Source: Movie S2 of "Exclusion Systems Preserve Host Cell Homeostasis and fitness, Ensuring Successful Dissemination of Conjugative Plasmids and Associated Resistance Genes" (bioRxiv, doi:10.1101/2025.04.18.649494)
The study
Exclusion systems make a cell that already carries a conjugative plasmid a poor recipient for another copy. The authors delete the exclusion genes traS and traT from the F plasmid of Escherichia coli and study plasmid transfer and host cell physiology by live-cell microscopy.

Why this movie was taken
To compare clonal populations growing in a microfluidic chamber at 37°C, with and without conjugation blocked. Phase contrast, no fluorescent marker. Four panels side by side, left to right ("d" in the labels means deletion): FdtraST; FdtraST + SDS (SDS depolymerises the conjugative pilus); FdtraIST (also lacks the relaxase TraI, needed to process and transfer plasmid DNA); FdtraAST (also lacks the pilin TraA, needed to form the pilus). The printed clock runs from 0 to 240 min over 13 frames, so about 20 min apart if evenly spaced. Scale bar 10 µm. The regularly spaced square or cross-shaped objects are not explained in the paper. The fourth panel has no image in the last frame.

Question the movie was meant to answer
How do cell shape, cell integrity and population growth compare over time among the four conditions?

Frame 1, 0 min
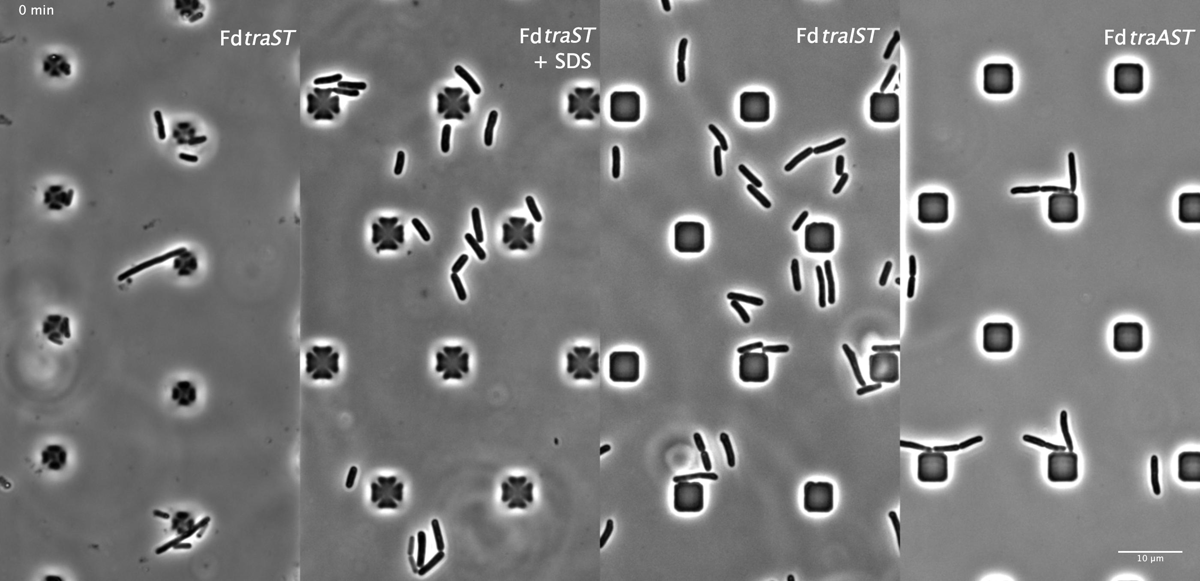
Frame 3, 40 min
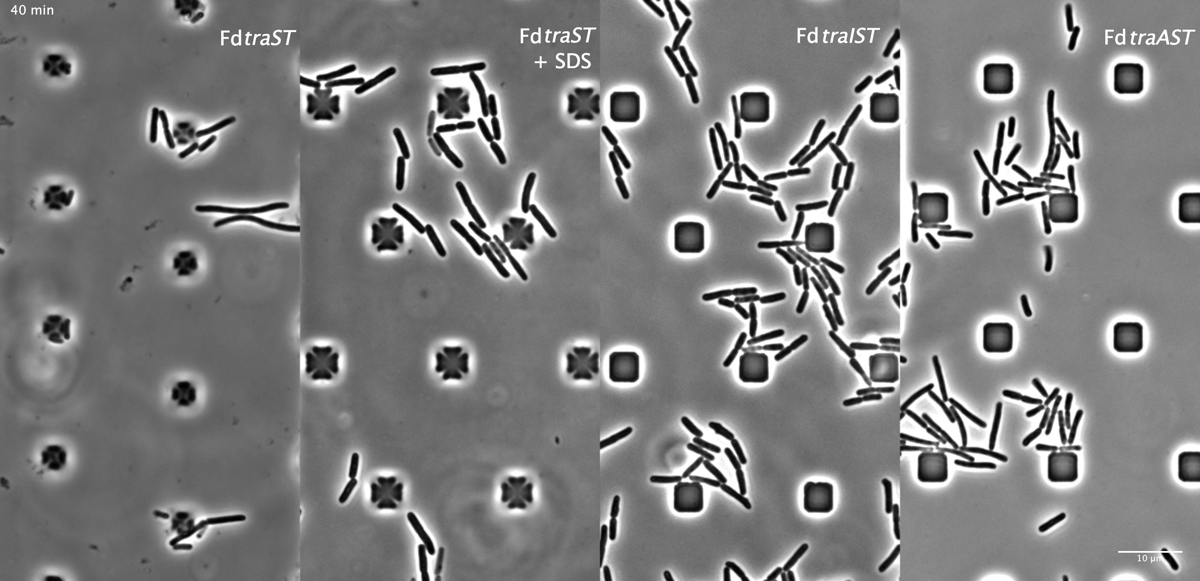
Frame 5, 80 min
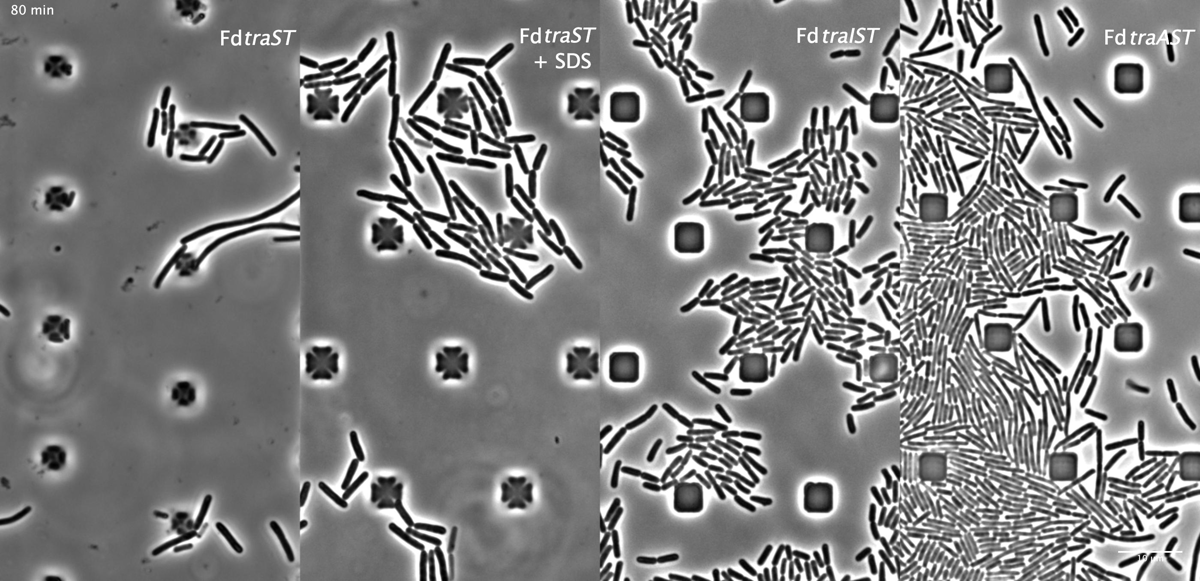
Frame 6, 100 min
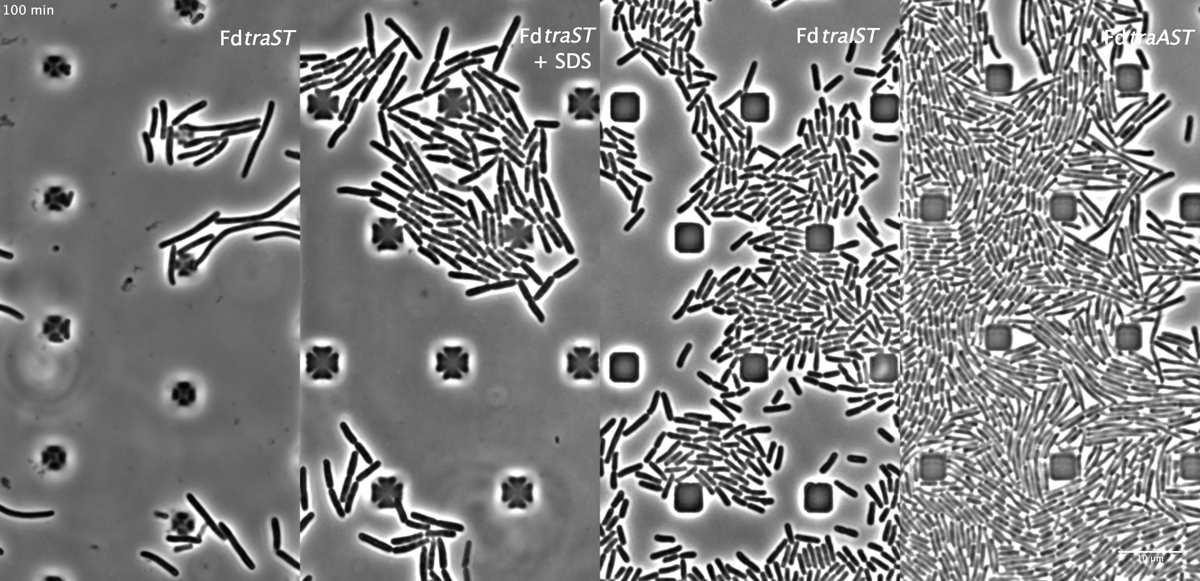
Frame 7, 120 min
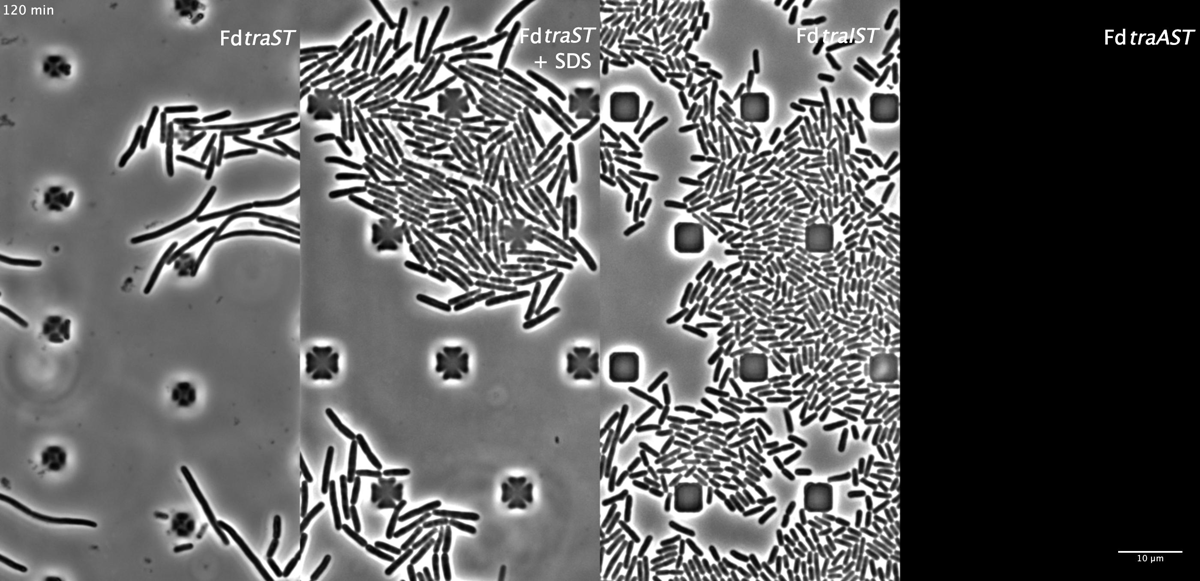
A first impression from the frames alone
F-carrying cells without exclusion turn into long smooth filaments while still making biomass. Seen: cells of about 10-12 µm are present at 0 min, one of about 23 µm with no constriction is present at 60 min, and filaments of 30 µm or more are present by 240 min. They stay phase-dark and keep lengthening. The SDS, traI and traA populations remain mostly rods of a few micrometres. Inference: septation is blocked before visible constriction while biosynthesis continues. Repeated mating between plasmid-bearing sisters, with SOS-induced SulA blocking FtsZ, would fit. Transfer, SOS and FtsZ are not imaged, and there is no wild-type F panel.

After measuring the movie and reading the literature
Bacteria without plasmid exclusion grow into long filaments
In this movie some bacteria whose F plasmid lacks its self-exclusion genes keep growing but divide too rarely and become filaments tens of micrometres long; the source paper already reports this, and shows that it does not need the SOS response the first reader proposed.

A cell carrying the F plasmid normally refuses further copies. Without traS and traT, sisters transfer it to one another continually. The first reader saw such cells become smooth filaments that keep growing, and suggested SOS-induced SulA as the cause.

The limits come first. This movie shows one field per condition, without wild-type F, DNA, SOS or FtsZ, so it can show shape and growth but no mechanism.

The shape is as described, in a minority of cells. At 60 min, whole objects over 15 µm number 2 of 12 in FdtraST (one probably a touching pair), against 0 of 69 with SDS, 0 of 144 without traI and 1 of 89 without traA. A cell of 13.5 µm at 40 min is 22.1 µm at 60 min, with no bright gap along it (peak 17; a finished division peaks at 74). Isolated objects reach 30-31 µm by 160-200 min. The longest traces, at 240 min, cross other cells and are not secure. The one solitary cell that could be followed grew from 8.6 to 21.2 µm in 40 min without dividing. Movies S1 and S3 show milder elongation, up to about 13 µm.

'Septation blocked' is too strong. The founder first divides equally; the 22.1 µm cell then sheds a 7.1 µm end piece, and a second, 8.1 µm, is present at 100 min. Short rods multiply beside the upper pillar. Division is delayed and irregular in some lineages.

The proposed cause is half right. That repeated mating is responsible is supported by the three controls and by the paper's count of 1.31 transfers per cell per hour against 0.0063 for wild-type F. SulA as the main step is contradicted: the sulA reporter rises, yet a lexA3ind- host, where SOS cannot be induced, still filaments and reaches more than 20 µm. A contribution to extreme length is not excluded. The authors find disturbed nucleoids and replisomes, including in lexA3ind-. That these stop the septum is inference.

The finding is in print: the paper names filamentous cells and cites this movie, shows the comparison in Fig. 1C, and plots lengths in Figs 3C and S4C. PMC13717191 repeats it by citation, and growth without division is familiar from FtsZ depletion (PMC5061873).

What remains is small: two end pieces cut from one filament, a behaviour the authors mention only as a possible origin of DNA-less cells. Without more events and a DNA stain, it establishes nothing further.

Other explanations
SOS-induced SulA as the main cause (the reader's idea): the sulA reporter is induced, but lexA3ind- abolishes induction while cells still filament and reach more than 20 µm. About 8%; a contribution to extreme lengths is not excluded. Needed test, sulA deletion, is absent from the paper.
Envelope stress or pilus contact alone: traI deletion keeps pili yet restores rods and abolishes Rcs/Cpx induction. About 10%; filament length in Rcs/Cpx mutants is not given in what I read, only death.
Chains of separated cells: uniform centrelines against a junction peak of 74. About 3% for the isolated cells; no membrane stain.
Field or founder selection, as this panel starts with a 10 µm cell: another field in Fig. 1C and Movies S1 and S3 repeat it. About 2%.
General F effect: no Fwt panel here; the paper's Fwt lengths stay under about 15 µm. About 2%.

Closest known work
Nearest: the source preprint itself (opened), same finding, same movie. PMC13717191 (passages opened): RK2 lethal zygosis; cites Couturier et al. for filamentation under unregulated F transfer; its own assays are of fitness, not shape. PMC2958807 (passages opened): conjugation induces an SOS (sfiA/sulA) reporter in plasmid-free recipients; no exclusion mutant or filament measurement in the passages read. PMC5061873 (passages opened): FtsZ-deprived E. coli grow as non-septate filaments for at least six mass doublings; same uncoupling, different cause. PMC8406263 (abstract opening only): transferred proteins suppress mating-induced SOS. Left as new: only a single-cell elongation figure (n = 1) and the sight of end pieces being cut off one filament.

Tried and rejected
Whole-panel length distributions in late frames: packing joins or fragments cells (median object width 0.34-0.4 µm). A 41.5 µm trace at 200 min peaks at 107 at a crossing: rejected as one cell. Fixed-threshold area: replaced by local contrast, because halos and crowding lowered it. Counts above 10 µm in traI and traA: rejected, pillar outlines were included. A check also missed the founder at 0 min, where it touches the pillar, so its FdtraST counts are low if anything. Doubling times were not compared across panels (pillars, cells entering). Small objects that never grow beside the lower pillar were not scored as dead cells.

